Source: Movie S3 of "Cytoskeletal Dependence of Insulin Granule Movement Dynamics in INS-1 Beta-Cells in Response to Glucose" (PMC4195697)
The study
The authors use live TIRF microscopy and super-resolution STORM imaging of cultured pancreatic beta-cells (INS-1 line) to ask how actin filaments and microtubules near the plasma membrane relate to the movement of insulin granules, in low and high glucose and after drugs that act on either cytoskeleton.

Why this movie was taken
It is part of the basic description of the microtubules, complementing still images of fixed cells. Living INS-1 cells express GFP-tubulin, which labels microtubules (shown in greyscale, brighter where there is more GFP-tubulin). TIRF illumination restricts the view to about 150 nm from the cell surface membrane. Single panel, no drug mentioned; the text discusses it with the low-glucose (basal) condition, but the caption does not state the glucose level. Imaged at 37°C, stated speed 10 frames per second, playback 6x real time; whether every acquired frame is kept in the file is unclear. No clock or scale bar is visible.

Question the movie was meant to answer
How do microtubules close to the cell membrane behave over time in living cells, if they change at all?

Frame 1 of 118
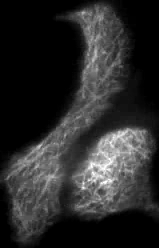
These INS-1 beta-cells keep a dense layer of microtubules just beneath the membrane attached to the glass, the zone where insulin granules dock and fuse. GFP-tubulin joins the cell's own tubulin in the polymer, so filaments stand out above a haze of unpolymerised subunits and out-of-focus polymer. Microtubules serve as tracks for kinesin and dynein carrying granules; work in other beta-cells suggests that many arise at the Golgi rather than the centrosome, and that a dense mesh can also hold granules back from the membrane. Individual polymers could grow and shrink at their plus ends, slide, bend or stay put, and the movie asks which of these happens here.

At the start, both shapes of cell have a well-polymerised network. In the long, narrow cell (possibly two in contact), microtubules run mostly along the axis, through the waist and into the tapering process at one end. The rounder neighbour has a criss-crossed mesh with no obvious radial focus. Its brighter signal probably reflects more GFP-tubulin or closer adhesion, and its brightest strands are likely bundles or overlaps. The dark gaps may be occupied by granules or other organelles, or may be membrane lifted from the glass. One frame cannot show whether the network is moving.

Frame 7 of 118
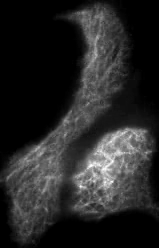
Microtubules under the membrane are being rearranged while the cells themselves stay put: both outlines and the long process hold, so the change lies within the network rather than in cell migration. In the rounder cell, bright strands shift and merge step by step. A zigzag bundle in the middle becomes sharper, a more continuous strand forms along the margin facing the neighbour, and the mesh between them redraws, yet several dark gaps and the straight transverse strand persist. The long cell changes less: its axial array remains, but one kinked strand in the upper lobe stands out more clearly beside a widening dark slit.

Bends and sideways displacement suggest that motors or actin flow push and buckle polymers that stay largely intact. Plus-end growth and shrinkage may contribute, but no single tip can be followed through this mesh. Strands moving in or out of the thin TIRF layer would also seem to appear or fade. The uncertain frame interval prevents speeds being used to separate these possibilities.

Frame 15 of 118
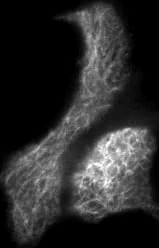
The rounder cell converts its submembrane microtubules from a zigzag, criss-crossed mesh into rounded compartments, without obvious net loss of polymer. The zigzag bundle first loses its sharp corners and links up with neighbouring strands. Curved strands then enclose several dim patches through the middle and upper part of the cell, while the straight transverse strand that had persisted earlier is no longer distinct. The lens-shaped gap at the lower edge stays put and gains a clearer rim.

The long cell shows a milder version: its axial array persists, but curved strands now outline round areas in the waist and upper lobe, and the dark slit there has lost its shape.

Microtubules are stiff, so such tight curves imply force, probably from motors, actin flow or strands being pressed around organelles. The enclosed patches look too large for single granules. Because similar loops emerge in both cells, bending looks widespread, though polymer turnover or vertical movement through the TIRF layer could also redraw the mesh.

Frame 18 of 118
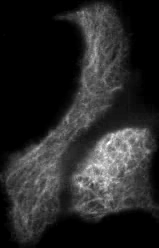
The rounder cell keeps most of its rounded microtubule compartments while redrawing strands beside them. The arch in its left half and the dim patches near the top remain recognisable from frame to frame, whereas the ring beside the arch gradually loses definition. Along the margin facing the neighbour, the bent strand gives way to a short, straight bright segment. Lower down, a straight strand emerges and runs obliquely toward the upper rim of the lens-shaped gap, which persists. Both cells dim together by about a tenth in the last frame, so their fainter strands there do not mean polymer was lost.

Compartments that last while neighbouring strands shift could surround stationary organelles, though crossing polymers could frame them too. If every acquired frame were kept, this interval would be about 0.3 s, too short for typical plus-end growth to redraw the mesh, so sliding, bending or a small movement through the TIRF layer better fits the local shifts.

In the long cell, a short transverse strand sharpens at the edge of the upper lobe while the axial array holds.

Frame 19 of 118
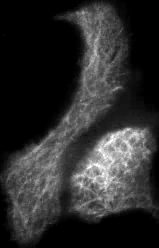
The microtubule network stays in place across this step, and both cells simply look brighter. The arch in the left half of the rounder cell, the rounded compartments near its top and the strand along the margin facing the neighbour all stand out more, but each was already present at frame 18. The two cells brighten by the same proportion, about 15%, and strands gain no contrast relative to their surroundings. That is what a change in illumination or exposure would do; new polymerisation in two separate cells at once, or a sudden return to focus, would not fit.

The oblique strand and lens-shaped gap in the rounder cell and the short strand at the edge of the long cell's upper lobe also hold their places. The compartments therefore last at least several frames, long enough to be real arrangements of the mesh rather than flicker. Changes that accumulate over several frames are better evidence of remodelling than differences between neighbouring ones.

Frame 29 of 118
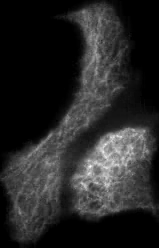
The microtubules keep rearranging under stationary cell outlines, and some changes now outlast single-frame flicker. In the rounder cell, the oblique strand above the lens-shaped gap fades over several frames and is gone by the end, leaving a less sharply rimmed dark patch. The arch in the left half flattens into a short bright bar, then disperses. Nearer the top, a curved strand comes to enclose a round dim area and stays recognisable, despite varying contrast, so at least some loops last for several frames.

The long cell keeps its central axial strand, but the dark slit beside it closes while a wavy strand appears toward the outer edge. A straight strand also sharpens along the margin below the waist.

Polymer is thus lost from view in some places and gained in others, without obvious overall collapse. Motor- or actin-driven bending probably contributes, but the oblique strand could equally have depolymerised or left the TIRF layer, since no retreating end is visible.

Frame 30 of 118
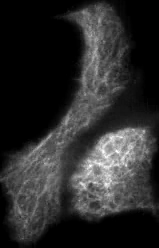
The microtubule network changes little in this single step. Both cells brighten together by about a tenth without gaining contrast between strands and background, so the apparent sharpening comes from illumination or exposure, not from a burst of polymerisation.

The brighter view helps show what has lasted. In the rounder cell, the loop near the top still encloses its dim area, but its rim reads as fairly straight segments meeting at corners. It may therefore be several crossing microtubules or bundles rather than one tightly bent polymer, which weakens my case that such loops require strong bending forces. The gap near the lower edge keeps the same size as one frame earlier and is now rounder than the original lens shape, and the oblique strand that once roofed it has not returned. That loss therefore outlasts the flicker in brightness.

In the long cell, the axial strand, the marginal strand below the waist and a round gap at the base of the upper lobe all persist. These shared landmarks suggest that much of the polymer survives while parts of the mesh shift.

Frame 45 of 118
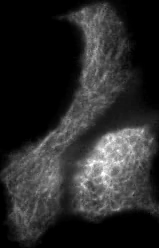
The rounder cell extends thin strands across one of its most persistent gaps. The gap near the lower edge stays open and dark through the first half of the interval, then is crossed and divided by fine strands; it becomes smaller but remains sparser than the mesh around it, so it is subdivided more than filled. Above it, the loop near the top breaks into smaller meshes, while a bright junction emerges in the middle and lasts several frames, shifting slightly toward the neighbour. It is probably where several microtubules overlap, not necessarily where they nucleate.

Two round dim areas beside this junction hold roughly the same places while strands around them change. Stationary organelles could sit there while the surrounding polymers move, though nothing here labels them.

In the long cell, the gap at the base of the upper lobe and the curved strand in the lower lobe fade, yet the axial alignment and waist margin persist. The cell's overall microtubule order thus outlasts its local arrangements. Lateral sliding, growth into the gap or movement into the TIRF layer could each explain the strands crossing it.

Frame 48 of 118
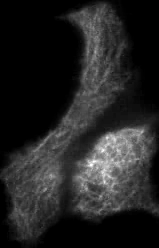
The rounder cell opens one space in its submembrane mesh while closing another, so polymer is being redistributed locally rather than lost across the network. The small dark pocket below and to one side of the bright junction widens stepwise into a broad, angular gap, as the strands that crossed its inner side give way to a line along its upper rim. Meanwhile the junction draws out into a forked strand, and the round dim area on its side nearest the neighbour fills with fine mesh.

The dim area on the junction's other side keeps its place. Of the two sites I suggested at frame 45 might hold stationary organelles, only this one still fits well.

In the long cell, a short oblique strand in the upper lobe now belongs to a longer axial line. Sideways sliding probably explains the paired opening and filling best, though shrinkage or strands leaving the TIRF layer could also clear the gap.

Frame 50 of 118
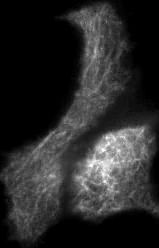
The rounder cell keeps the gap it has just opened and redraws the polymer around it, so the opening was not a single-frame fluctuation. A curved strand now lines the gap's upper side and meets the lower end of the forked strand at a bright node, while an oblique strand sharpens on the side facing the long cell. The fork itself loses its clean outline and blends into a brighter, denser patch linking it to the margin. That patch probably reflects overlapping microtubules, or strands settling closer to the membrane, since there is no traceable growing end to show new polymerisation.

The dim area beside the fork still holds its place, though its edges are softer, which remains compatible with a stationary organelle.

In the long cell, the central axial strand of the upper lobe becomes clearer and more continuous, while the marginal strand below the waist stays put. Its aligned array is again steadier than the neighbour's mesh, perhaps because parallel packing in a narrow cell leaves less room for sideways movement.

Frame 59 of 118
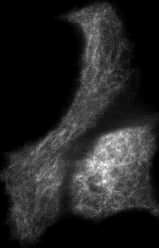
The rounder cell thins its submembrane mesh just above the persistent gap. There a round dim area takes shape beside the bright node over several frames, bounded below by the curved strand. That strand thins but still separates the dim area from the gap, while the oblique strand on the side facing the long cell fades. The dim area lies about where one seemed to fill at frame 48, so I dismissed a stationary organelle there too soon: mesh may simply have passed beneath it.

The node holds its place and brightens relative to the cell as strands around it change, suggesting a stable crossing or anchorage, though nothing identifies it as a nucleation site. The dim area across the fork also persists.

In the long cell, paired strands sharpen along the waist and oblique ones brighten in the lower lobe, while the upper lobe's outer oblique strands fade. Its array therefore remodels too, but mostly along the cell axis, probably through sliding, turnover or movement within the TIRF layer.

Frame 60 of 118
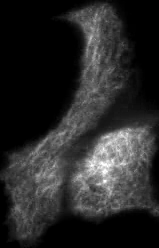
The microtubule network stays in place across this step. Both cells brighten together, by about 11% in the rounder cell and 14% in the long one, while strands keep the same contrast against their surroundings. As at frames 19 and 30, this reports illumination or exposure rather than sudden polymerisation.

In the rounder cell, the bright node holds its position, and the short strand leading from it still separates the round dim area above from the gap below. The gap keeps about the same extent, so no polymer has visibly moved into it. A small loop near the lower margin keeps its place but now has straight sides and corners, so crossing microtubules explain it at least as well as one tightly curled polymer.

The long cell's axial strands also persist through the upper lobe and waist, supporting a stable overall alignment.

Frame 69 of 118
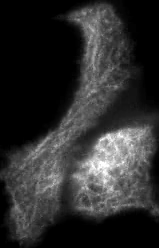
The rounder cell coarsens the mesh in the region below the persistent gap, gathering polymer into thicker-looking strands around open pockets. Fine texture there gives way over several frames to dark round spaces with distinct rims, and a similar small ring forms under the margin facing the long cell; both last to the end of the interval. Polymers probably slid together into bundles or were pushed aside by organelles, though loss of the finest microtubules would look much the same.

The bright node vanishes within the first few frames, while the dense patch above it stays bright. My frame 59 suggestion of a stable crossing or anchorage was therefore too strong: it was probably a temporary overlap. The gap beside it survives as the strand along its upper rim changes shape.

In the long cell, oblique strands fan from the waist toward the upper lobe's outer edge, beside an axial bundle that holds its course. Local order there can change without disturbing the main alignment.

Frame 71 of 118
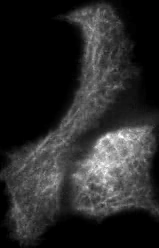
The rounder cell holds its dense microtubule patch near the side facing its neighbour. The patch looks fainter over these two frames, but the rest of the rounder cell and the long cell dim by about a tenth with it; relative to its own cell, the patch changes by only a few percent. Dimming shared by two separate cells points to illumination or exposure, so there is no good sign of polymers dispersing or depolymerising here. The patch has also outlasted the bright node that once lay beneath it.

Below, the persistent gap keeps its place and roughly its size, and the round pocket near the lower margin sits between straight strands that converge above it. Several strands nearby line up roughly parallel to that margin. Crossing polymers thus explain this pocket better than a tightly curled one. Near the top, rimmed dim areas persist, with a straight oblique strand running between two of them.

In the long cell, the axial bundle of the upper lobe resolves into parallel strands while the oblique fan beside it stays recognisable, so the main alignment holds.

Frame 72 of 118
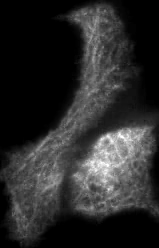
The rounder cell keeps its microtubules largely in place and brings one of them more clearly into view. Near the top, two rimmed dim areas are separated by a fairly straight oblique strand, which was traceable over the preceding frames and is now at its sharpest and most continuous. Its gradual appearance while the network around it holds suggests a single microtubule or bundle settling closer to the membrane or straightening, although growth along that line is not excluded. The lasting positions of the dim areas still fit organelles pressing into the mesh, though crossing bundles could frame them too.

The dense patch facing the neighbour and the persistent gap with its dark centre are both where they were. Lower down, the strands parallel to the margin become less continuous, perhaps through small shifts. Both cells brighten by about 4%, too little to change this reading.

The long cell's oblique strand toward the upper lobe's outer edge remains clear beside the axial bundle.

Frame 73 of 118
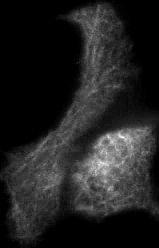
The microtubules show no convincing rearrangement in this step. Both cells dim abruptly by about a fifth, but their strands keep the same contrast relative to the surrounding signal, so illumination or exposure explains the change better than defocus, and far better than depolymerisation in two separate cells at once. A few patches of mesh look featureless because the weaker signal is coarsely compressed.

The network's landmarks survive. In the rounder cell, a short bright strand at the upper margin, the smaller rimmed dim area beside it and the persistent gap all keep their places. The dense patch facing the neighbour is as strong as before relative to its cell and contains a short bright bar. The oblique strand between the two upper dim areas is fainter but lies along the same line. Near the lower margin, fairly straight strands still converge above the dim pocket, so there is no evidence of bending there.

The long cell keeps its axial strands through the upper lobe and waist, again indicating stable overall alignment.

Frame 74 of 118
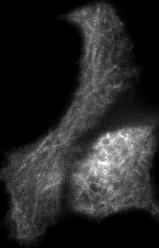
The rounder cell's microtubules come through the brief dimming intact. Both cells recover about half of their lost brightness together, and the strands reappear along the same lines, so the previous step did not remove polymer. Straight strands still converge above the pocket near the lower margin.

Near the top, the smaller rimmed dim area is unchanged, and the oblique strand beside it remains faintly traceable. Its survival through several frames makes a crossing microtubule or bundle more likely than a chance pattern. The persistent gap keeps its place, with a thin strand marking its upper edge and a darker wedge beneath. The dense patch facing the neighbour still contains its short, bright bar, which is now clearer; it probably marks overlapping polymers or strands nearer the membrane, since no growing end can be followed.

The long cell's axial strands run clearly through the upper lobe and waist, where they frame narrow spaces along the same axis, so its main alignment has held.

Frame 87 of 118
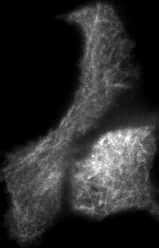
The rounder cell evens out its submembrane microtubules, gaining polymer signal on the sparse side away from its neighbour. There the signal rises gradually by roughly a tenth relative to the whole cell, and strands become visible along the outer margin. The short bright bar in the dense patch holds through the first few frames, then gives way to many thin strands while the patch dims only slightly. Polymers have probably slid apart and spread, though the far side could also have settled closer to the glass.

From about frame 80 an oblique strand lines the upper edge of the persistent gap and lasts to the end, while the gap keeps a small dark core. Near the top, the smaller rimmed dim area keeps its place and is only softer at the end, which still fits an organelle. The oblique strand beside it is recognisable until about frame 84, then blends into the mesh. A straight strand sharpens along the lower margin.

In the long cell, a transverse strand at the upper lobe's outer edge strengthens early and persists, meeting a short axial strand at an angle, while the oblique strand above it is fainter by the end. The main axial array holds. Sliding, growth or settling into the TIRF layer could each explain the new strands.

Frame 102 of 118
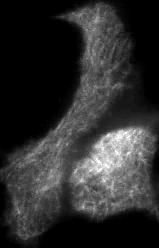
The rounder cell breaks up the straight strand along its lower margin and rebuilds that region as small rimmed pockets with more polymer signal around them. The strand survives the first few frames, then an arch rises over a dim space beside it and closes into a ring that lasts to the end. Above, a short strand perpendicular to the margin also appears and holds its place for several frames. Bending or sliding around an organelle probably explains the ring, though crossing polymers could frame it too. Both this lower region and the sparse side away from the neighbour brighten relative to the cell while the dense region keeps its brightness, so polymer is spreading or settling closer to the membrane, not being lost.

In the long cell, the central axial strand of the upper lobe fades from about midway, leaving a short upper segment, while parallel oblique strands sharpen toward the outer edge. The transverse strand there weakens, then returns kinked. My repeated description of this axial strand as steady was too strong: overall alignment lasts, but individual bundles do not. Shortening, sliding or leaving the TIRF layer could each account for its loss.

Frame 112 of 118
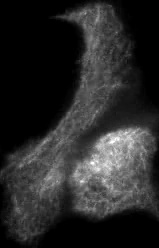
The rounder cell takes apart the pockets it had just built along its lower margin and clears polymer from beneath its dense region. The ring there becomes box-like and, with the short strand perpendicular to the margin, disappears within about five frames, leaving finer mesh and some oblique strands. Crossing, shifting polymers now explain that ring better than one microtubule curled around a fixed organelle, as I favoured at frame 102.

The persistent gap meanwhile widens early and stays broad. Its reopening near the same place suggests a recurring obstacle, perhaps an organelle or slightly lifted membrane. The dense region loses its thick strands but keeps its share of the cell's signal; its fainter look at the end is shared by both cells, so it does not show loss of polymer. Small bright spots near its margin hold for several frames; these are probably overlaps, since none grows into a traceable filament.

In the long cell, the outer oblique strands survive most of the interval, then fade, while axial strands sharpen along the waist. Local bundles again turn over within a lasting alignment, by sliding, turnover or movement through the TIRF layer.

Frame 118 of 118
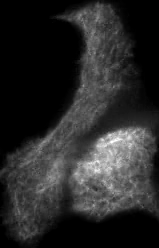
The rounder cell keeps redistributing its submembrane microtubules to the end. A short bright bar near its upper margin draws out over several frames into a longer straight strand, while the bright spot farther along the side facing the neighbour stretches into a short bar and then disperses into mesh. My frame 112 view that no spot grew into a filament needs softening, although overlapping polymers sliding apart or tilting into the TIRF layer explain the strand as well as plus-end growth does.

Box-like pockets reappear along the lower margin and partly last, so that region repeatedly rearranges. The persistent gap narrows to a dark core as strands form around it and break into mesh.

In the long cell, the paired waist strands blur while short strands sharpen in the outer upper lobe.

Overall, individual strands and gaps come and go within seemingly stable outlines and network alignment. Sliding, bending, polymer turnover and vertical movement remain unresolved, and granules are unlabelled, so effects on their transport cannot be judged.

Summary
Beta-cell microtubules form a dense layer beneath the attached membrane, where they probably both carry insulin granules and restrict their access to it (PMC9305484). Here this layer rearranged gradually while both cells largely kept their outlines. If every frame was kept, the movie lasts about 12 s; otherwise longer.

By frame 29 (about 3 s), the rounder cell's sharp, criss-crossed strands had given way to a mesh around rounded dim patches. By frame 45 thin strands crossed one gap, and from frame 48 (about 5 s) another widened nearby. A bright node held there through frame 61, then vanished by frame 64. Pockets along the lower margin formed and dispersed between frames 87 and 112, and a straight strand lengthened near the upper margin by frame 118. The slowest change was an evening out: the sparse side away from the neighbour rose from a little over half to about three quarters of the cell's mean signal, mostly after frame 60.

The long cell kept its axial alignment, although individual strands faded, including a central bundle by frame 102. Polymer was thus mostly redistributed. Strand contrast fell by about a fifth in the rounder cell but under a tenth in the long one, and the rounder cell did not dim overall, so shared bleaching or defocus explains only part of its finer look.

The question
Near-membrane microtubules do change: individual strands, crossings and gaps come and go within a dense network whose alignment, in the long cell, lasts. The change is progressive. Fine pattern similarity falls to about 0.65 after ten frames in both cells, and after thirty to 0.42 in the rounder cell and 0.50 in the long one. Comparing frames 1, 29, 59 and 118 shows this clearly. Steps such as 29 to 30 and 71 to 74 show no burst of assembly or loss: the brightness of both cells flickers together, by up to a fifth, while relative strand contrast holds.

How the network moves is not clear. Sliding, bending, growth, shrinkage and movement through the TIRF layer all remain possible, because no tip can be followed. Beta-cell microtubules are reported to last for hours at basal glucose (PMC9305484), and kinesin KIF5B slides them in another beta-cell line (PMC12582565), which favours displacement of existing polymer. Growth also occurs in this line: the companion EB3-GFP recording shows many moving plus ends in low and high glucose and almost none after taxol. Uncertain frame intervals prevent reliable speeds.

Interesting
1. The rounder cell keeps its strongest microtubule signal toward the long cell and upper margin (frames 1 to 118), but this asymmetry weakens as the far side brightens. It could mean polarised polymer that spreads, or closer adhesion that extends; the trend is clear, its cause uncertain. A membrane dye with TIRF, plus 3D tubulin imaging, would separate these.

2. A dark pocket occupies nearly the same site in the rounder cell in frames 29, 59, 73 and 118, despite changing strands around it. It may mark a stationary organelle or lifted membrane. I am moderately sure the site recurs, but not what fills it. Mitochondrial, ER and membrane markers would test this; a granule marker would show whether granules gather or are excluded there.

3. The long cell's alignment outlasts its bundles, and its pattern changes more slowly than the rounder cell's mesh, which lacks one axis. Cell shape may guide microtubules, but two cells make this tentative. Micropatterned narrow and round cells, with EB3 and tubulin imaged together, would test shape and separate growth from sliding.

